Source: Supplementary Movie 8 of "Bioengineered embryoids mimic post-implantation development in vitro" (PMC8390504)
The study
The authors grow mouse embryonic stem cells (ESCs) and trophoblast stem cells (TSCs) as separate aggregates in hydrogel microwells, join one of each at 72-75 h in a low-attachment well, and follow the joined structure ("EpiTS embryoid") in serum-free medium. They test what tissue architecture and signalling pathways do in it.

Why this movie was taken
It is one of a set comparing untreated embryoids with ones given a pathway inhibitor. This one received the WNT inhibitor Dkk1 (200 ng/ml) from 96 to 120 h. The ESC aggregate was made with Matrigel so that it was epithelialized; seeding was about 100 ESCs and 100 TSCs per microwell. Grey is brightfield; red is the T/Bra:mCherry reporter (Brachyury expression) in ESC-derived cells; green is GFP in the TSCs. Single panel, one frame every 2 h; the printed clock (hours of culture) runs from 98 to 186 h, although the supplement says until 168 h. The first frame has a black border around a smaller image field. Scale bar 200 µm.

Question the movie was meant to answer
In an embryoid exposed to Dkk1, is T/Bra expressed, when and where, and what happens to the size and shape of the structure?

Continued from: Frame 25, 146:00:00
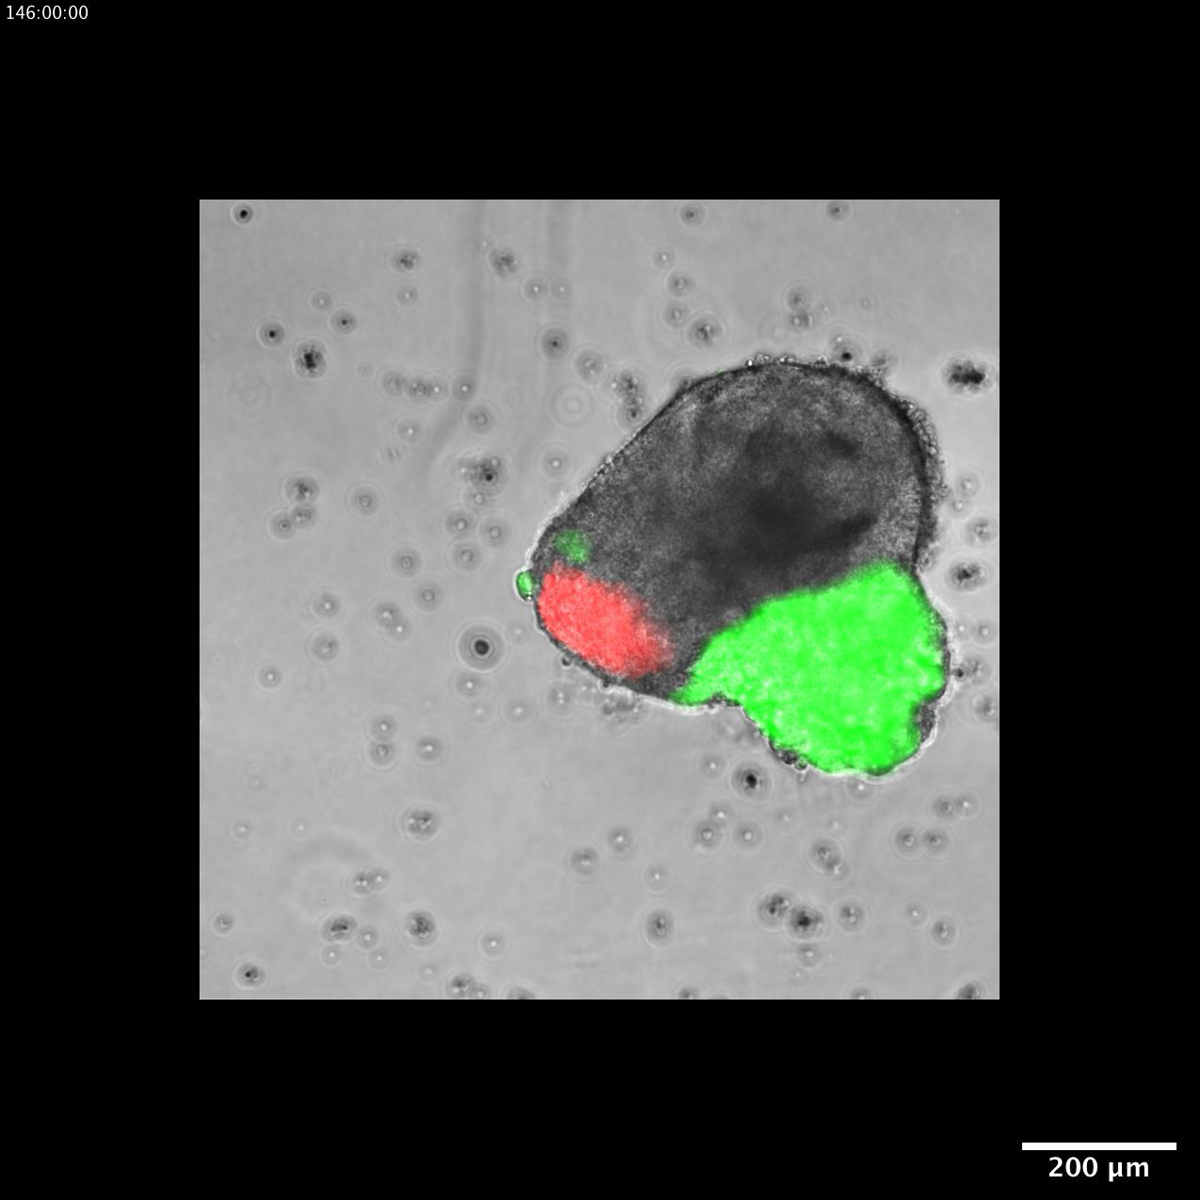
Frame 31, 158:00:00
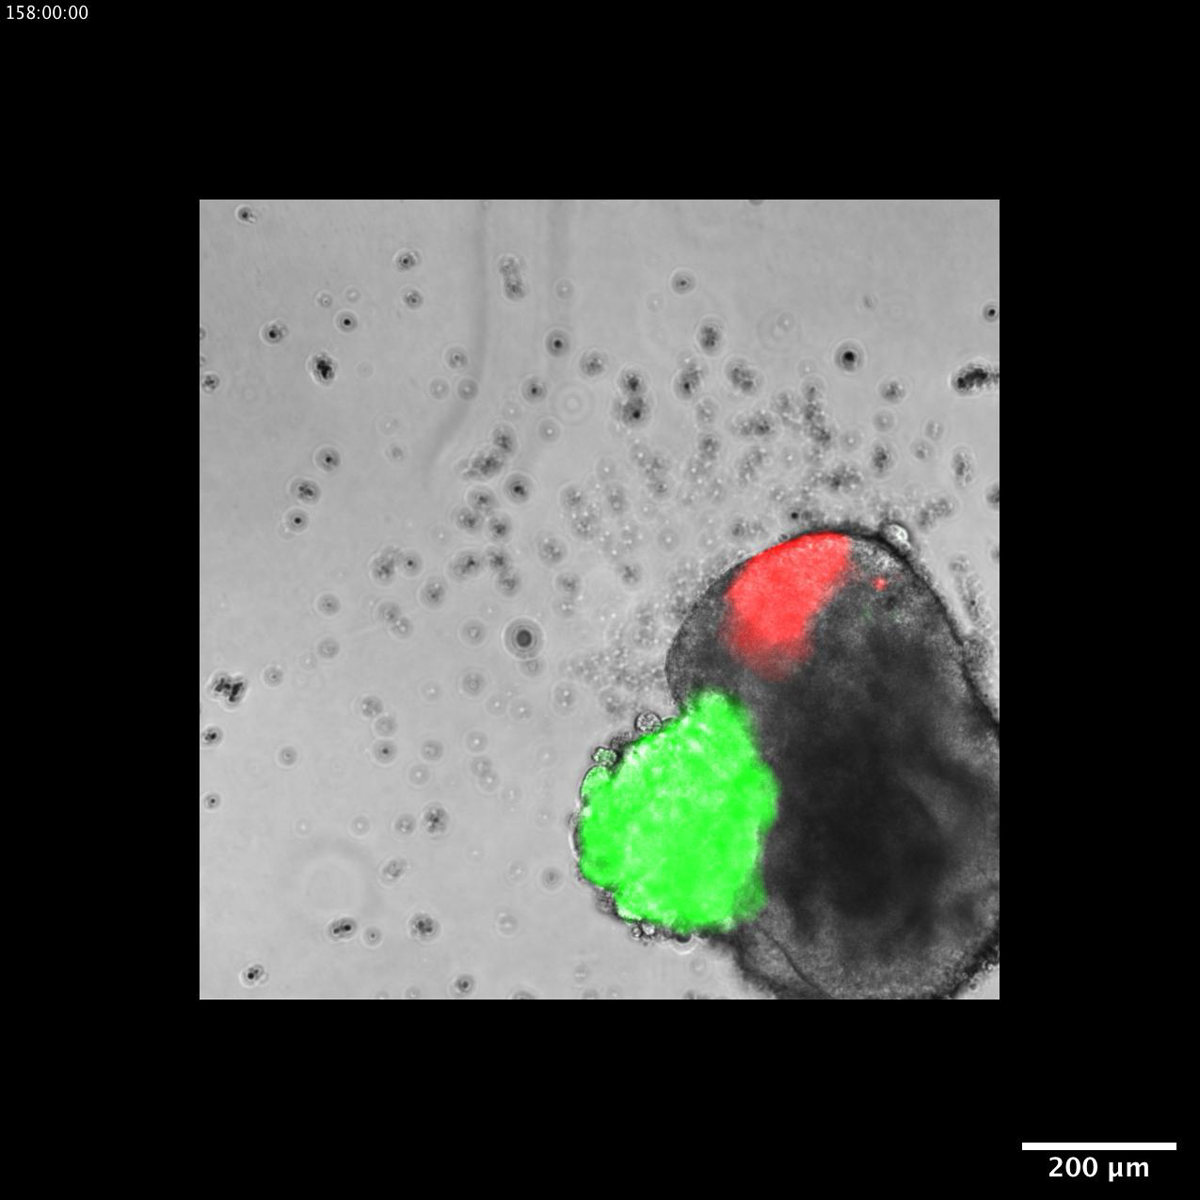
The ESCs keep Brachyury confined to one pole, and the domain's rapid spread slows. T/Bra:mCherry spans about 210 µm, and its visible area grows by roughly 30% in 12 h after tripling in the 12 h before; this is roughly in step with the enlarging tissue, as expected if a WNT/Brachyury loop now holds a streak-like territory. A T/Bra-negative strip still separates it from the TSCs. Tiny T/Bra specks come and go at its margin from 150 h, and by 158 h one clearer speck lies beside it, which could be a dispersing cell or debris.

The ESC compartment appears to grow: at least 600 µm shows along its axis even though its far end has drifted out of the field, so total length cannot be measured. The T/Bra pole is a broad dome with no narrow outgrowth; the earlier taper may have depended partly on view, since the embryoid turned at 150-152 h.

The stray TSCs lose visible GFP. The rounded cell on the surface dims while its body remains, which suggests a dying cell or one losing GFP. The patch buried beside the pole breaks up and fades, but as the embryoid turned and grew darker, it may only have moved out of focus. The main TSC mass does not grow and looks rounder, with a deeper notch beside the T/Bra pole. Shed cells accumulate again.

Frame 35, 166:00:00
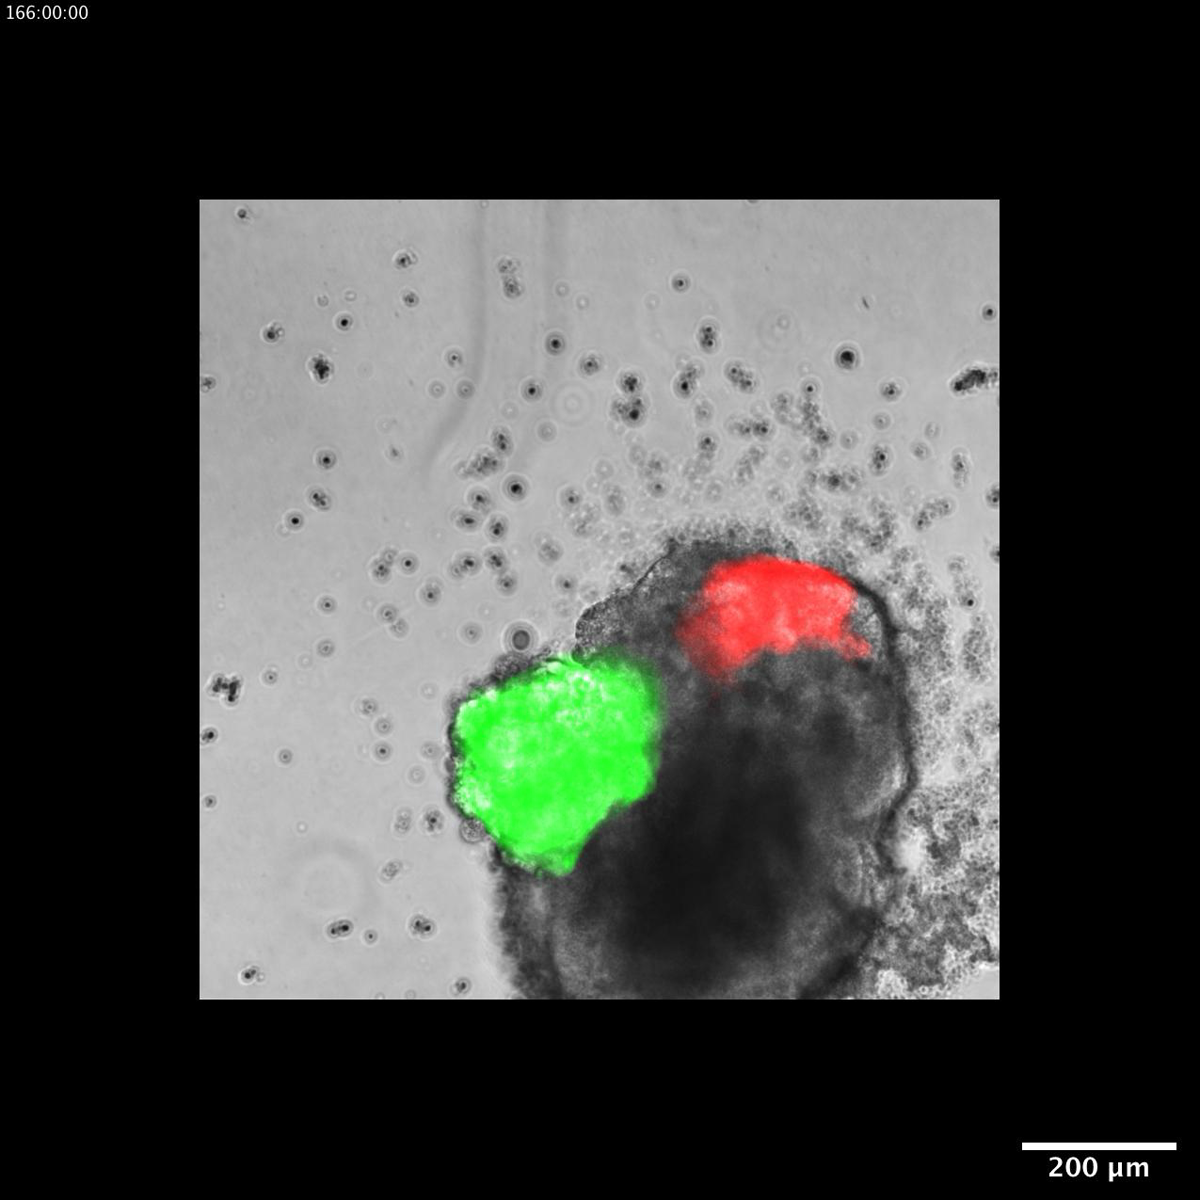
The ESCs still hold Brachyury at one pole, and the territory keeps enlarging while it is reshaped. T/Bra:mCherry extends sideways under the outer edge, from about 210 to 250 µm at its longest, and its visible area grows by about 30% in 8 h without becoming thinner overall. Because the embryoid turns through this interval, part of the reshaping may be a change of view. The isolated positive speck becomes a short strand by 160 h, links to the domain by 162 h and merges by 166 h. It was therefore probably living T-positive cells rather than debris; either the cells moved together or those between them switched on Brachyury.

The pole remains a broad dome, so maintained Brachyury has not produced a narrow axial outgrowth. The T-negative shoulder facing the TSCs loses its smooth outline and gathers rounded cells, suggesting local shedding or epithelial loosening. The dense cell bank along the opposite flank mostly comes into view as the embryoid drifts, so it need not reflect sudden death.

The TSC mass keeps its size, while the last faint stray GFP signal disappears.

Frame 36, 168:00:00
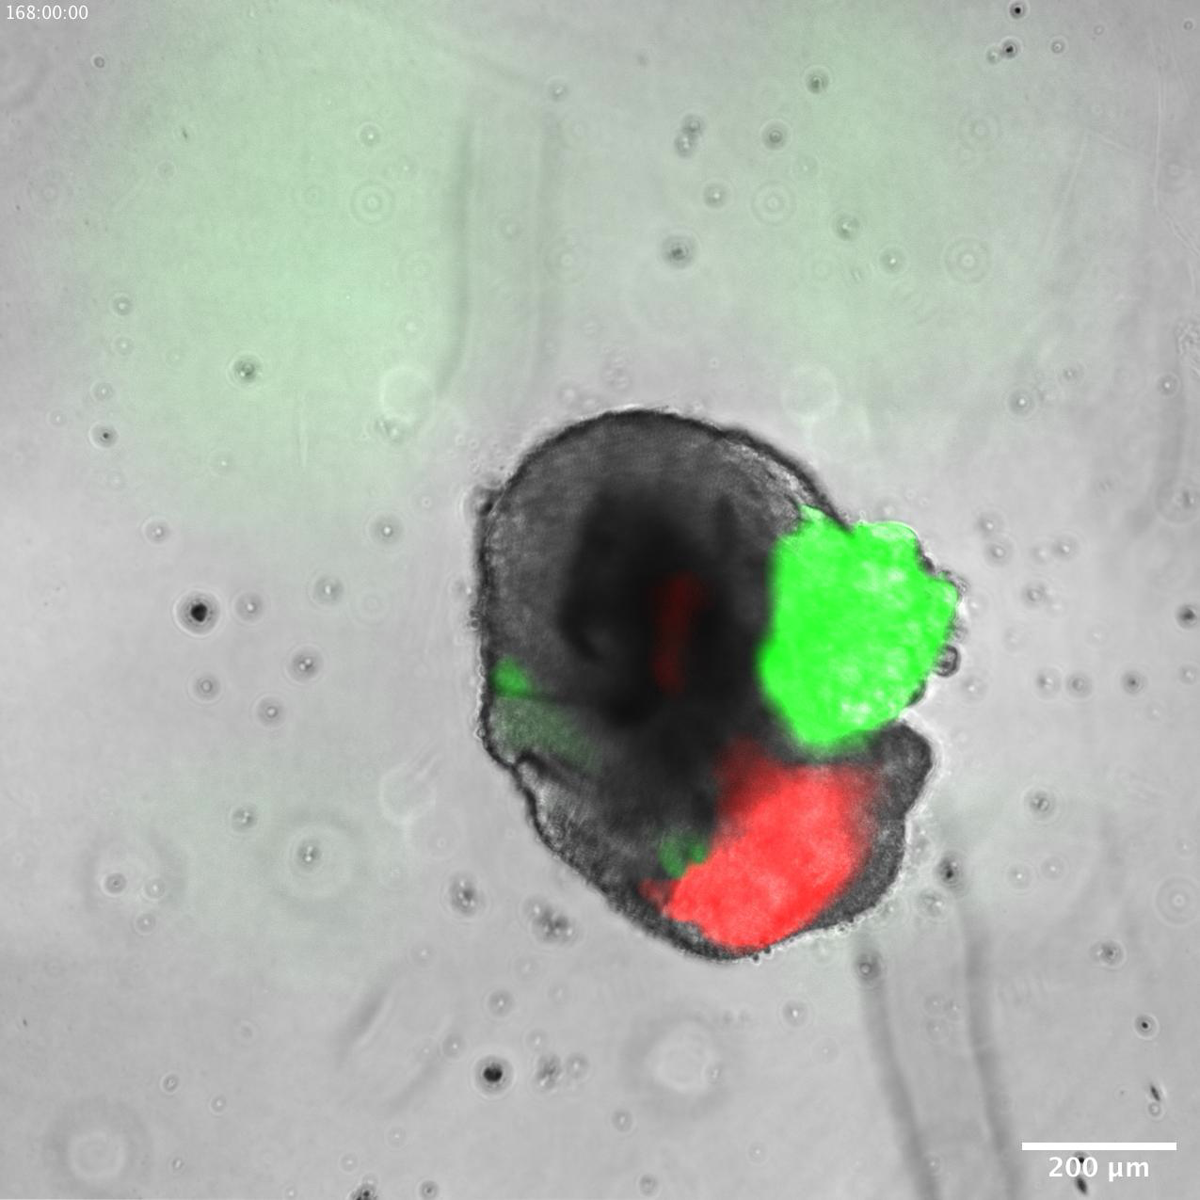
By the stated endpoint, the ESCs retain a T/Bra-positive territory at one pole, about 48 h after treatment nominally ended, so Brachyury has not been permanently blocked. The territory now measures about 330 µm at its longest, with nearly twice the area seen 2 h earlier; growth cannot be that fast, so the new view, probably with a stronger display, exposes territory hidden before. The ESC part, now whole in view, measures roughly 740 µm along its axis. An untreated embryoid is similarly large and broad at this age (about 780 µm, Supplementary Movie 7). The T/Bra end forms a broad lobe set off by the deep TSC-side notch and a fold on the opposite flank, with no narrow outgrowth. The fold may be tissue buckling or an older feature exposed by turning.

The embryoid was probably washed and repositioned: the debris is gone and it has turned sharply. The T-negative shoulder now looks smooth, so its earlier roughness was more likely clinging cells than epithelial loosening.

Stray GFP patches on the far flank and beside the T/Bra pole show that some dispersed TSCs probably survived out of view. A faint T/Bra strip inside the dark core could be internal T-positive cells or autofluorescence; turning and stronger display may have revealed both. The main TSC mass remains similar in size.

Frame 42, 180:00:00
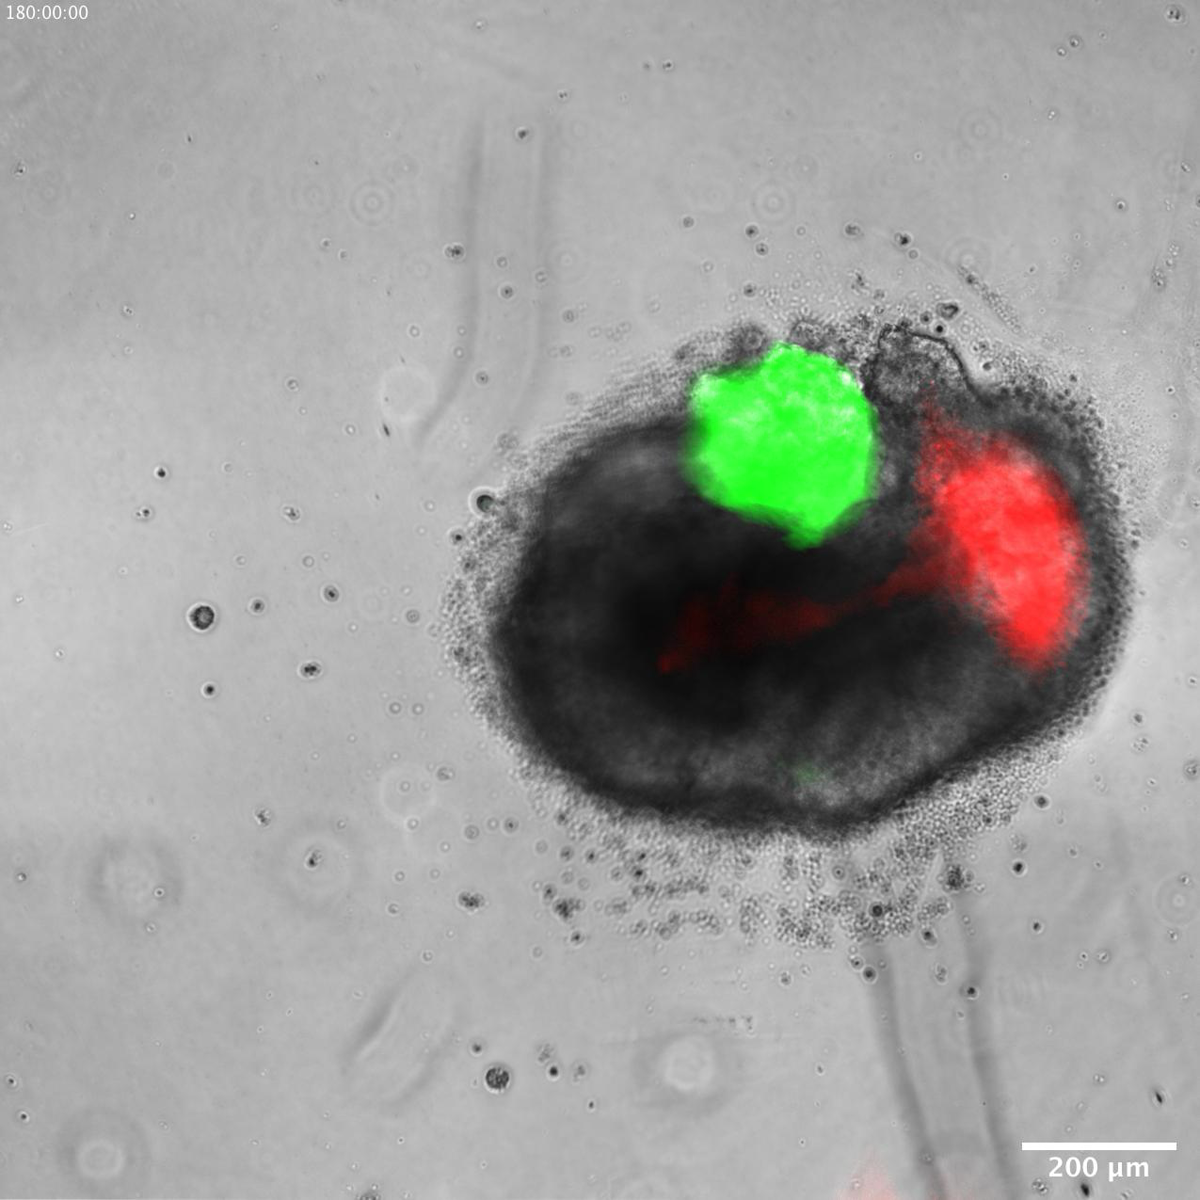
The ESC compartment now shows a T/Bra-positive strand running inward from the pole, roughly 350 µm along the long axis. The isolated core strip dims at first, patches appear between it and the pole from 174 h, and by 178-180 h they form a nearly continuous track. This makes my earlier autofluorescence option less likely. The strand could be T-positive cells moving inward or cells along the path switching on Brachyury. In embryos, T is also needed in the notochord (PMC8722351), but this reporter alone cannot identify axial mesoderm. Turning could have brought an existing strand into view. An untreated embryoid also carries faint T/Bra signal into its dark core at this age (Supplementary Movie 7).

The polar domain stays about 300 µm long but now sits behind a T-negative rim. The ESC part reaches about 820 µm and the flank fold smooths out, so it grows as a broad oval without a narrow outgrowth.

Cell shedding becomes heavy, especially after 176 h, and the T-negative lobe beside the TSCs crumples into a thin-walled bleb, suggesting local tissue breakdown. The untreated embryoid sheds heavily too, so overgrowth or exhausted medium is more likely than an inhibitor effect. The compact TSC mass shrinks in view, from about 270 to 245 µm across, and its stray GFP patches mostly fade; cell loss, burial in the growing ESC tissue or GFP dimming could each contribute.

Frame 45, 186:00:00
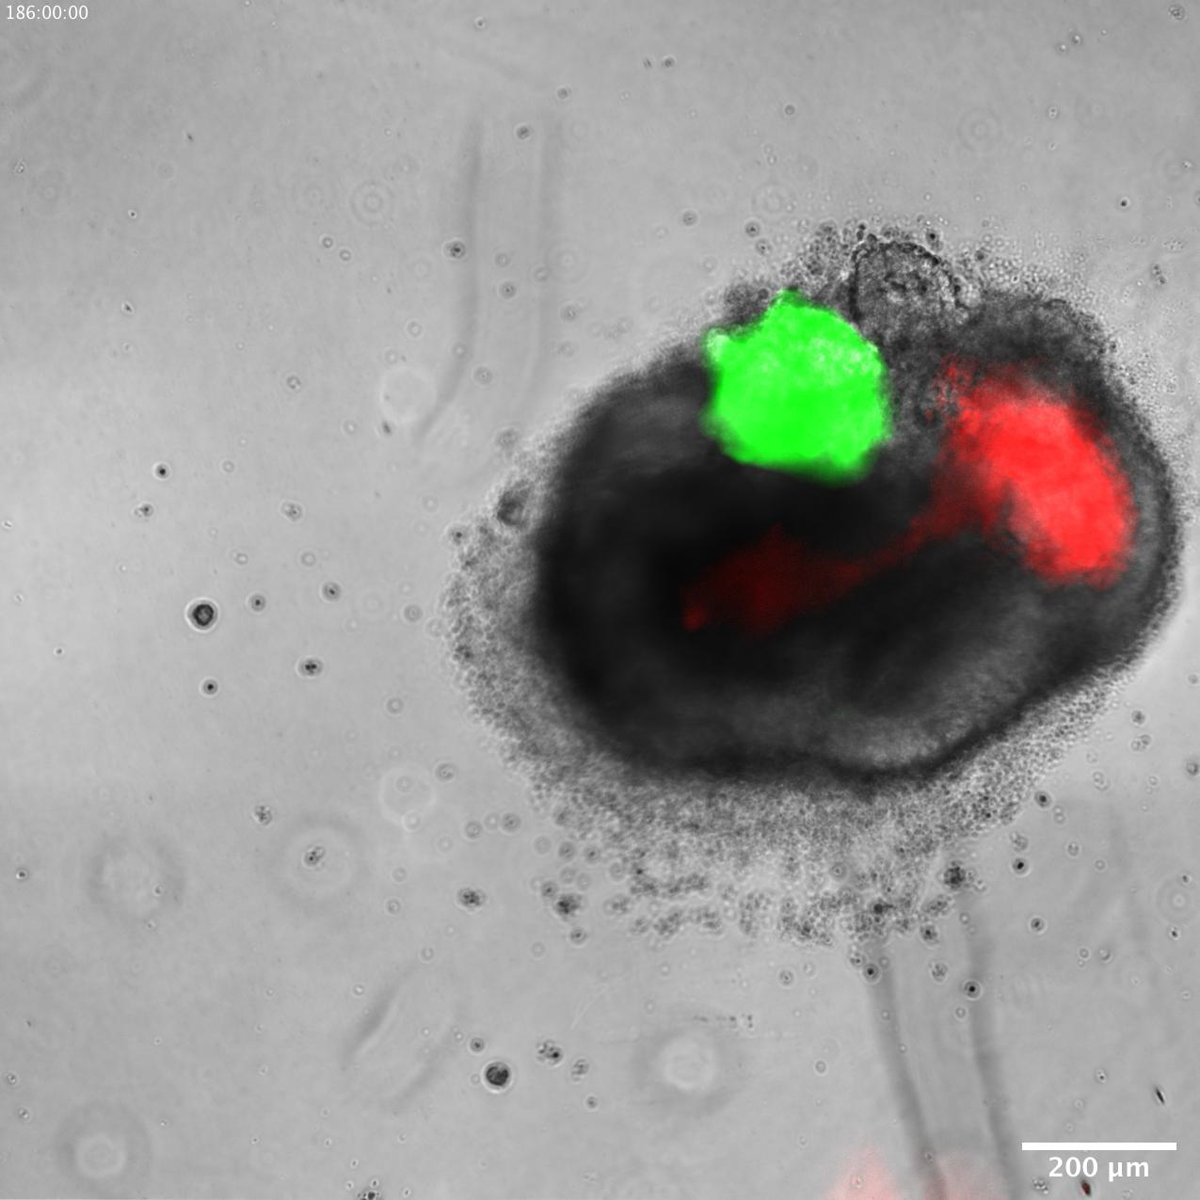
The ESCs hold their Brachyury pattern while the tissue around it deteriorates. The T/Bra-positive strand, patchy until 180 h, is continuous with the polar domain from 182 h and keeps nearly the same orientation, so it is unlikely to be a chance overlap. Its inner end broadens into a faint club; cells may be spreading or accumulating reporter there, but a slight tilt could do the same. At the TSC-side edge, T-positive cells become speckled with gaps, suggesting loosening or patchy loss of expression.

The ESC part still lengthens by about 4% in 6 h, to roughly 850 µm, though clinging cells blur its edge; growth is slow but not shown to have stopped, and no narrow outgrowth forms. The bleb loses its smooth wall and fills with granular cells, while shed cells thicken into a broad halo, partly exposed as the embryoid shifts away. The TSC mass stays compact, slightly smaller at about 235 µm, and the last flank patch nearly vanishes.

After the treatment window, then, Brachyury starts and polarizes with only broad growth. The untreated embryoid of Supplementary Movie 7 ends about as large and as broad, so growth and shape here give no sign of impairment; a somewhat later onset and a smaller T/Bra territory are the only differences seen, in one embryoid whose treatment the duplicated files leave uncertain.

